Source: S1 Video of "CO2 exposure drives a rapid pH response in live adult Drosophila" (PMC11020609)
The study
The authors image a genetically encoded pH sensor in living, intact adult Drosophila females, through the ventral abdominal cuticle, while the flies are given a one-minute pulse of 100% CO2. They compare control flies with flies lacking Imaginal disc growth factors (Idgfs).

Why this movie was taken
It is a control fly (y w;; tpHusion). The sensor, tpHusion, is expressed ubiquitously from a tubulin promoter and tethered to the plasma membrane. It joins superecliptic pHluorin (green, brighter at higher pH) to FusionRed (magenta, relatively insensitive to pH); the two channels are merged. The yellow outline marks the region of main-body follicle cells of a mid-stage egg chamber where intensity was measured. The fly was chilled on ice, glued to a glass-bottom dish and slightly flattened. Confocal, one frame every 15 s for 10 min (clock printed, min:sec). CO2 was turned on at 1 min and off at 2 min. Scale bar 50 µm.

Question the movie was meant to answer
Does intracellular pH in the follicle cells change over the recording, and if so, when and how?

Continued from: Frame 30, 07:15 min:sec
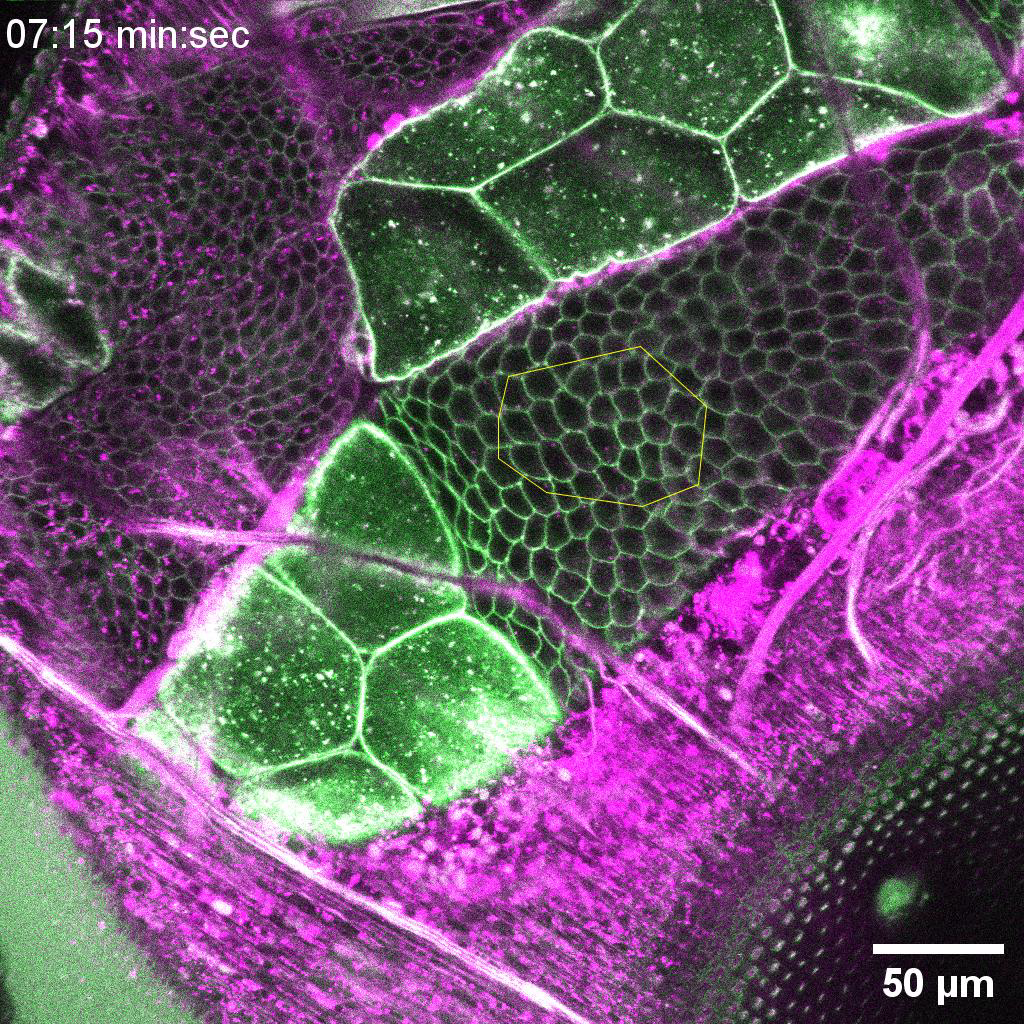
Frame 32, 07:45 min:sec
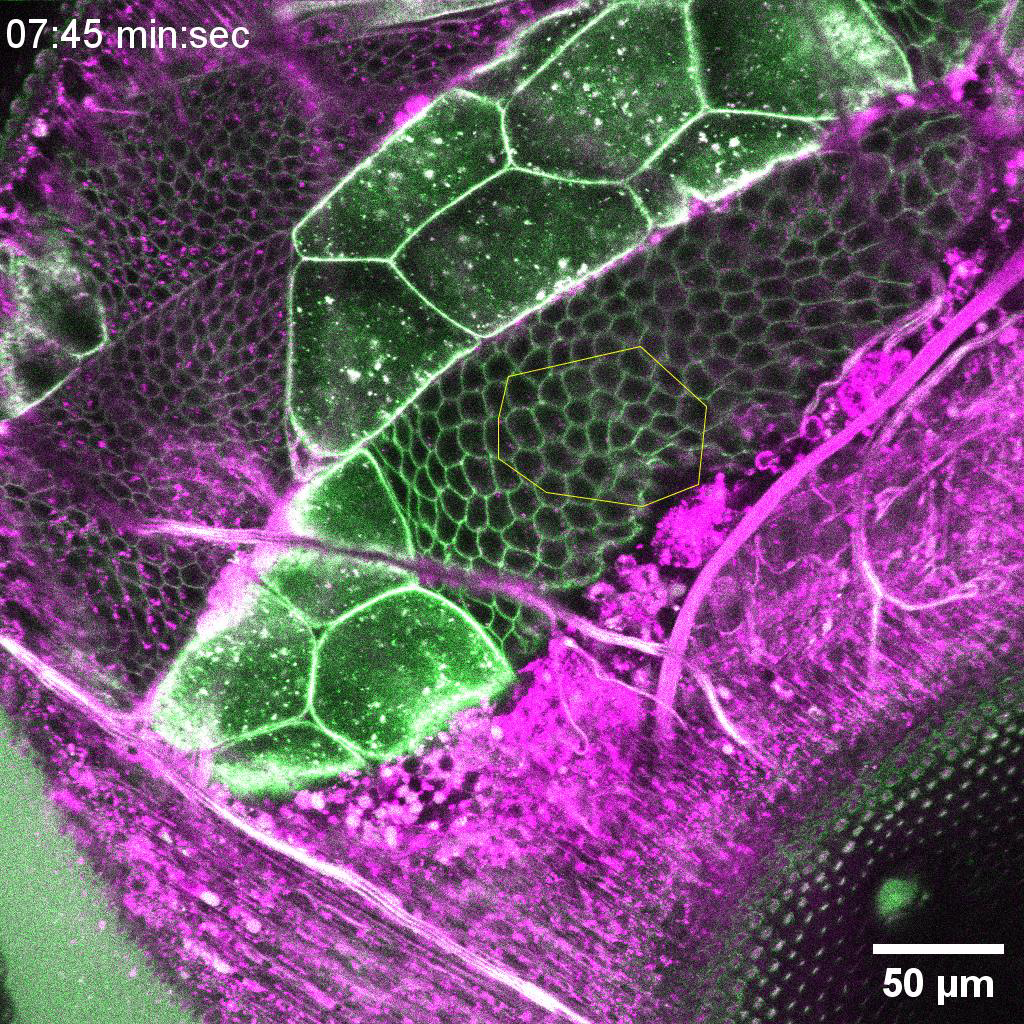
The ovary goes through another large movement, while follicle-cell pH stays near its recovered level. By 7:30 the lower nurse cells have pulled back about 20 µm from the fat body and the follicle sheet retracts with them, briefly opening a gap along that side. The upper nurse cells hardly move until then, then slide about 40 µm toward the lower cluster within 15 s, and their scalloped edge smooths along much of the sheet. Separate pulls on neighbouring ovarioles, probably by their muscle sheaths, would explain this staggered order.

Follicle cells next to the lower nurse cells, still narrow at 7:30, are broader by 7:45, while cells toward the far end lengthen along the sheet; the unbroken mosaic again fits elastic strain. A tube beyond the stout strand now shows clear branches, which strengthens its reading as a trachea.

Outlined membranes look fainter, especially near the sheet's edge, but show no return to FusionRed dominance, and both nurse-cell clusters keep strong pHluorin. Tilt or focus explains this better than renewed acidification.

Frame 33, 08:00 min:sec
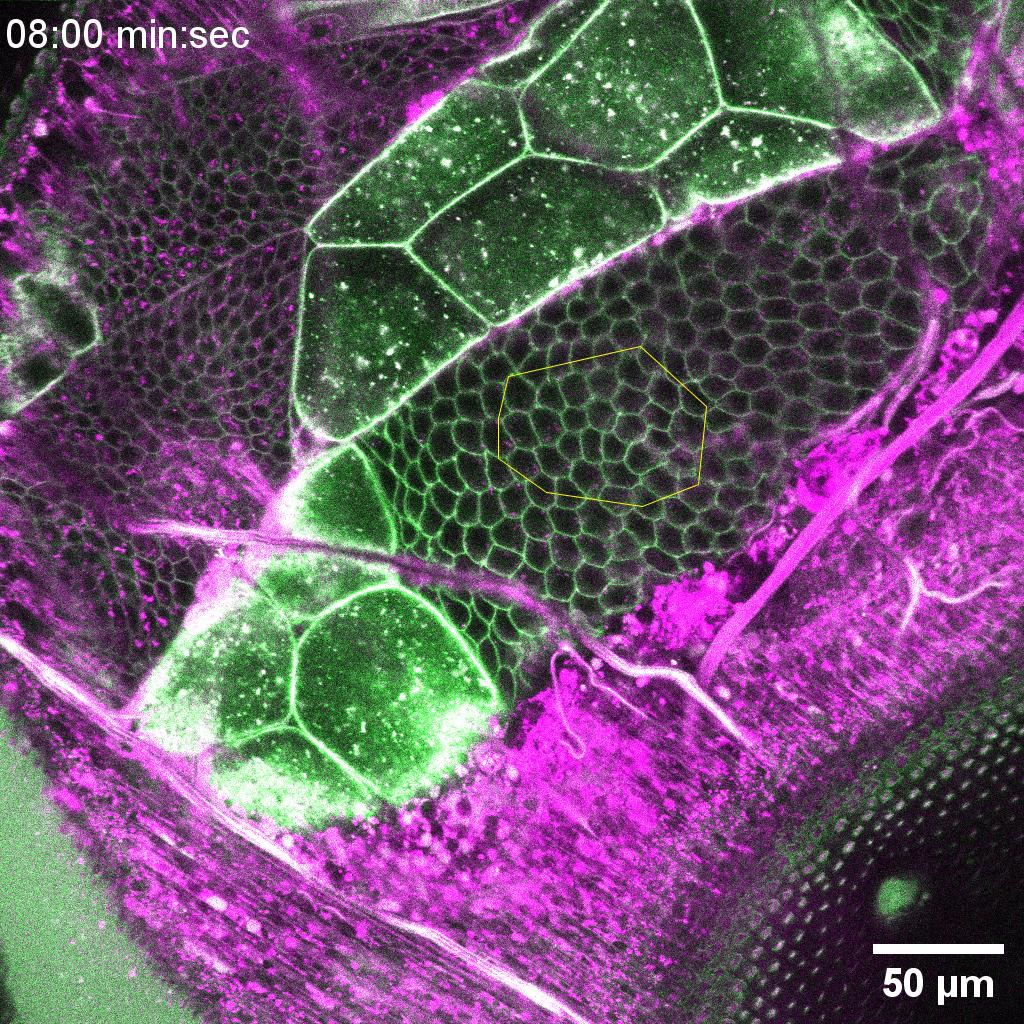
The egg chamber is pushing back toward the fat body, while follicle-cell pH stays at its recovered level. The free edge of the follicle sheet advances roughly 30 µm and closes the gap opened at 7:30, and fat-body lobes move about as far ahead of it. The advance adds rows of follicle cells without obviously enlarging them, so the chamber has probably rolled or pressed closer to the cuticle, bringing more of its curved surface into focus. Far-end cells that were long along the sheet become more compact, as expected of elastic recoil.

The stout strand shifts outward and straightens, the branched trachea moves about 18 µm, and the tube crossing the lower nurse cells kinks as it slackens. The largest lower nurse cell rounds up. Both nurse-cell clusters shift only about 8 µm, in different directions.

Membranes near the sheet's edge are distinct again and pHluorin still leads FusionRed in the outlined cells. That quick return supports tilt or focus, not acidification, as the cause of the fainter borders at 7:45.

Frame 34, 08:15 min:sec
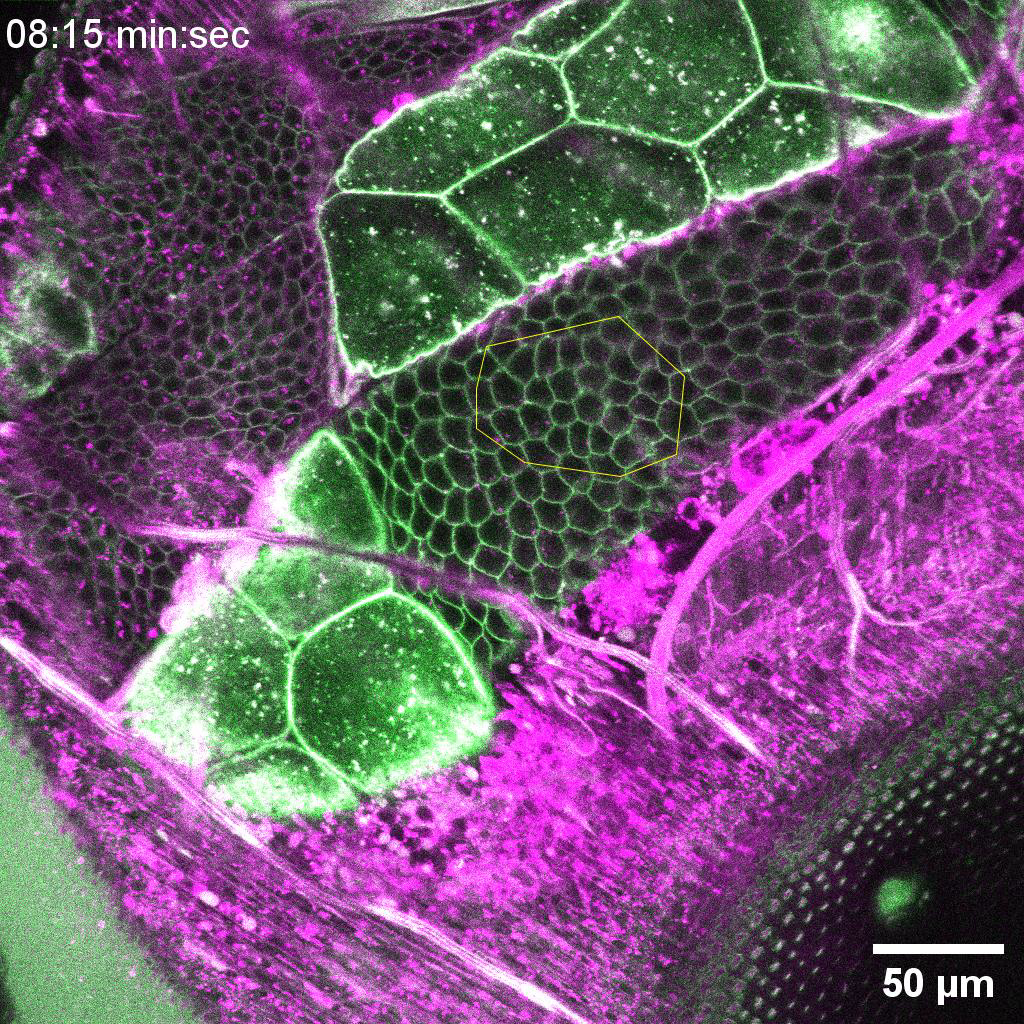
The follicle cells hold their recovered pH while the egg chamber's push toward the fat body reverses. Outlined cells retreat about 6 µm, but the fat-body lobes, stout strand and branched trachea come inward by roughly 25 µm, covering follicle cells at the sheet's edge. Tissues moving inward together suggest a broad pull or release of abdominal pressure, perhaps muscular, rather than a change within the epithelium. The strand bends as it yields, so it may be carried passively.

The upper nurse cells slide 20–25 µm away from the lower cluster, undoing much of their 7:45 approach and uncovering follicle cells between them. Their near end crinkles, while the lower nurse cells barely move, again showing that the chambers are moved independently. The follicle mosaic stays unbroken. Fine branches now visible beyond the strand strengthen the tracheal reading there.

Membrane pHluorin keeps its lead over FusionRed in the outlined cells, with no clear further rise, which supports a recovery plateau.

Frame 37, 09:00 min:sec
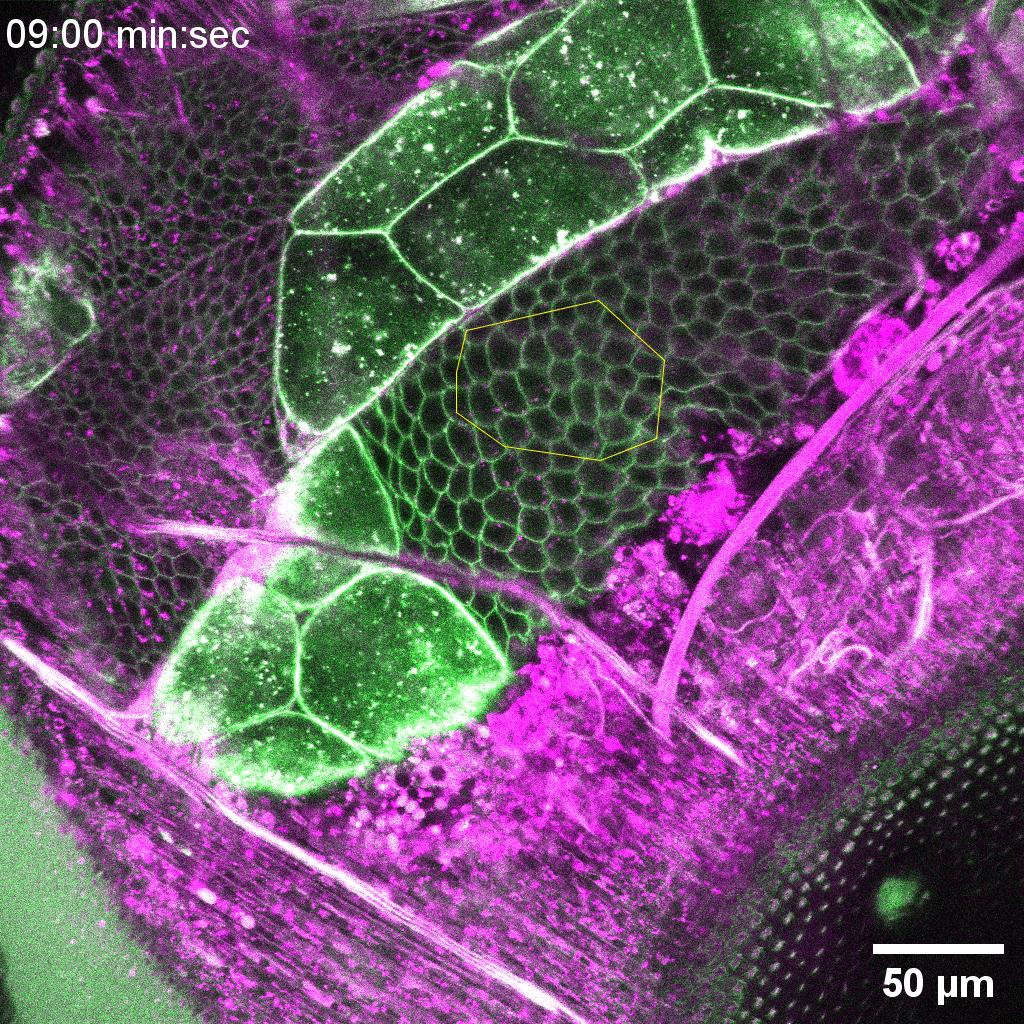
The follicle cells hold their recovered pH 7 min after CO2 ended, while separate muscle pulls probably keep deforming the ovary. Membrane pHluorin still leads FusionRed in the outlined cells, with a ratio within a few percent of rest. Their borders look a little softer, but nurse cells stay strong in pHluorin and FusionRed does not regain dominance, so tilt or focus is likelier than renewed acidification.

The follicle sheet shifts about 5 µm by 8:30, some 8–9 µm in a different direction by 8:45 and 4–5 µm more by 9:00. Far-end follicle cells lengthen along the sheet at 8:30 and are more compact by 8:45, again fitting elastic strain. The upper nurse cells at first only draw back and return by about 10–13 µm; after 8:45, when their outer edge is deeply indented, they slide about 25–30 µm toward the lower cluster and smooth out. This repeats the 7:45 approach, suggesting recurring pulls on that ovariole.

The stout strand presses toward the sheet at 8:30, then withdraws and straightens, reopening a gap in which fat-body lobes round up. Slender tracheal tubes beyond it coil, probably as their slack increases.

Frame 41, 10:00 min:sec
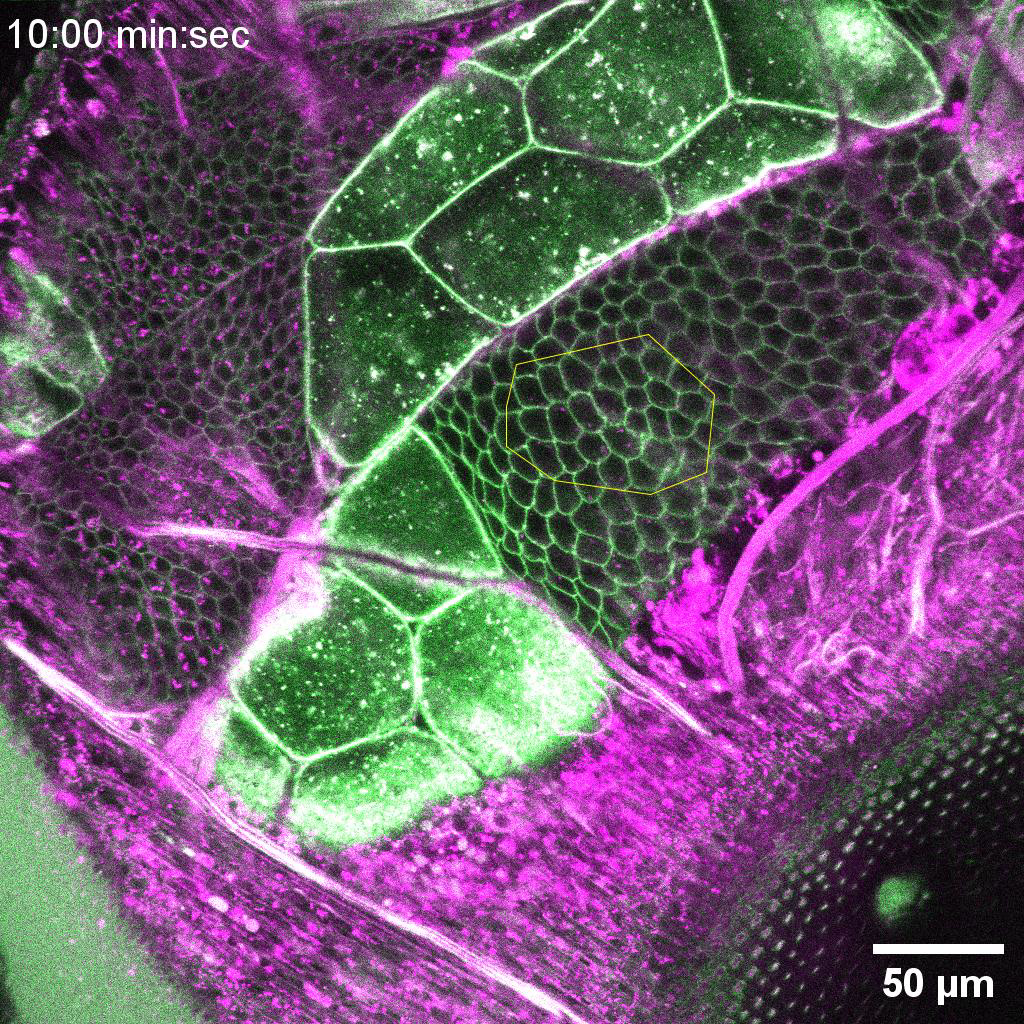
The follicle cells end the recording at their recovered pH, despite one of the largest organ movements yet. By 9:30 the upper nurse-cell edges scallop and the stout strand kinks. After 9:45 the lower nurse cells surge about 40 µm toward the sheet and fat body within 15 s, bringing more of their cluster into view. The outlined cells are carried only about 25 µm in that step, so follicle cells between them are squeezed narrow and elongated, yet the mosaic stays unbroken. The upper cluster's near end lengthens and its edge smooths, fitting another probable muscle pull.

Membrane pHluorin leads FusionRed throughout. The outlined borders sharpen at 10:00, coinciding with this movement, so crowding or focus explains that better than late alkalinization. The ratio ends a few percent above rest, too little to call an overshoot.

Overall, follicle-cell pH falls rapidly when CO2 begins, is lowest around the end of the pulse, then climbs from about 15 s after it and regains its resting ratio roughly 5 min after CO2 ended. Buffering, CO2 washout and acid-base transport probably share the recovery, but this control alone cannot separate them or reveal the role of Idgfs.

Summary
Follicle cells in an intact fly set their pH by balancing CO2 and acid against buffering and membrane transport. From 0:00 to 0:45 their pHluorin/FusionRed ratio was steady while organ movement reversibly squeezed the sheet. By 1:00, the first frame with CO2 on, the ratio had fallen by almost a third, and by 1:15 to about a third of rest, in follicle and nurse cells alike. CO2 probably entered through tracheae and hydrated, releasing protons faster than cells could absorb or export them.

The ratio was lowest, about a fifth of rest, at 1:45–2:00. It began rising by 2:15, within 15 s of CO2 going off, was about halfway back near 3:45–4:00, reached 84% of rest by 5:30 and returned to rest at about 7:15, then stayed within a few percent of it to 10:00. CO2 washout, buffering and acid-base transport could all contribute to recovery. Organ movement nearly stopped late in the pulse, stayed mostly small until 5:30, then deformed the epithelium strongly without visible breaks.

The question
Yes, follicle-cell pH changes: it falls within one 15 s interval of CO2 onset, deepens by 1:15, is lowest at 1:45–2:00, and rises from 2:15 until about 7:15. Compare 0:00, 1:15, 2:00, 4:00, 7:15 and 10:00. The movie clearly answers direction and timing, because the reversible ratio change occurs across differently moving tissues while bare cuticle changes by less than 5% over the pulse. It answers magnitude only partly: without calibration there are no pH values and the floor may be sensor-limited. The final ratio lies about 4% above rest, but shifting focus and a slow 12% brightening of the cuticle are as large, so neither overshoot nor incomplete recovery can be claimed. It does not show which mechanism restores pH or what Idgfs do.

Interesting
1. Acid loading was much faster than recovery: more than four fifths of the fall was complete by 1:15, but half-recovery took nearly 2 min and full recovery about 5 min. Nurse cells and the whole follicle sheet recovered nearly in proportion to their own resting ratios, which suggests a shared step such as CO2 washout. The asymmetry is sure, its cause unsure. The apparent lead of the lower nurse cells at 1:00 probably reflects scan timing, since other flies show the same graded drop. Test with faster line scans, hemolymph pH, and carbonic anhydrase or transporter inhibition.

2. Follicle cells narrowed and rounded again within 15–30 s. Typical tissue displacement fell to 2–3 µm per 15 s at 1:45–2:15, and two other control flies also moved only 0–3 µm then, although they moved less beforehand. This suggests an elastic epithelium under muscle pulls that CO2 suppresses. Deformation is sure; muscle as its source is probable, suppression less certain. Test with faster volumetric imaging, muscle calcium reporters and muscle silencing.

3. At rest the ratio fell about two-fold along the sheet, from cells beside the lower nurse cells to the far end; CO2 nearly erased this gradient and recovery restored it. Isolated stage 9–10B follicles usually show a pH gradient with posterior terminal follicle cells most alkaline (PMC4302609), the opposite direction if these nurse cells mark the anterior. Germline and follicle pH could differ, but expression, depth, haze and tilt are equally plausible. The contrast is sure, its meaning is not. Test with nigericin/high-potassium calibration in each tissue and a pH-insensitive matched sensor.

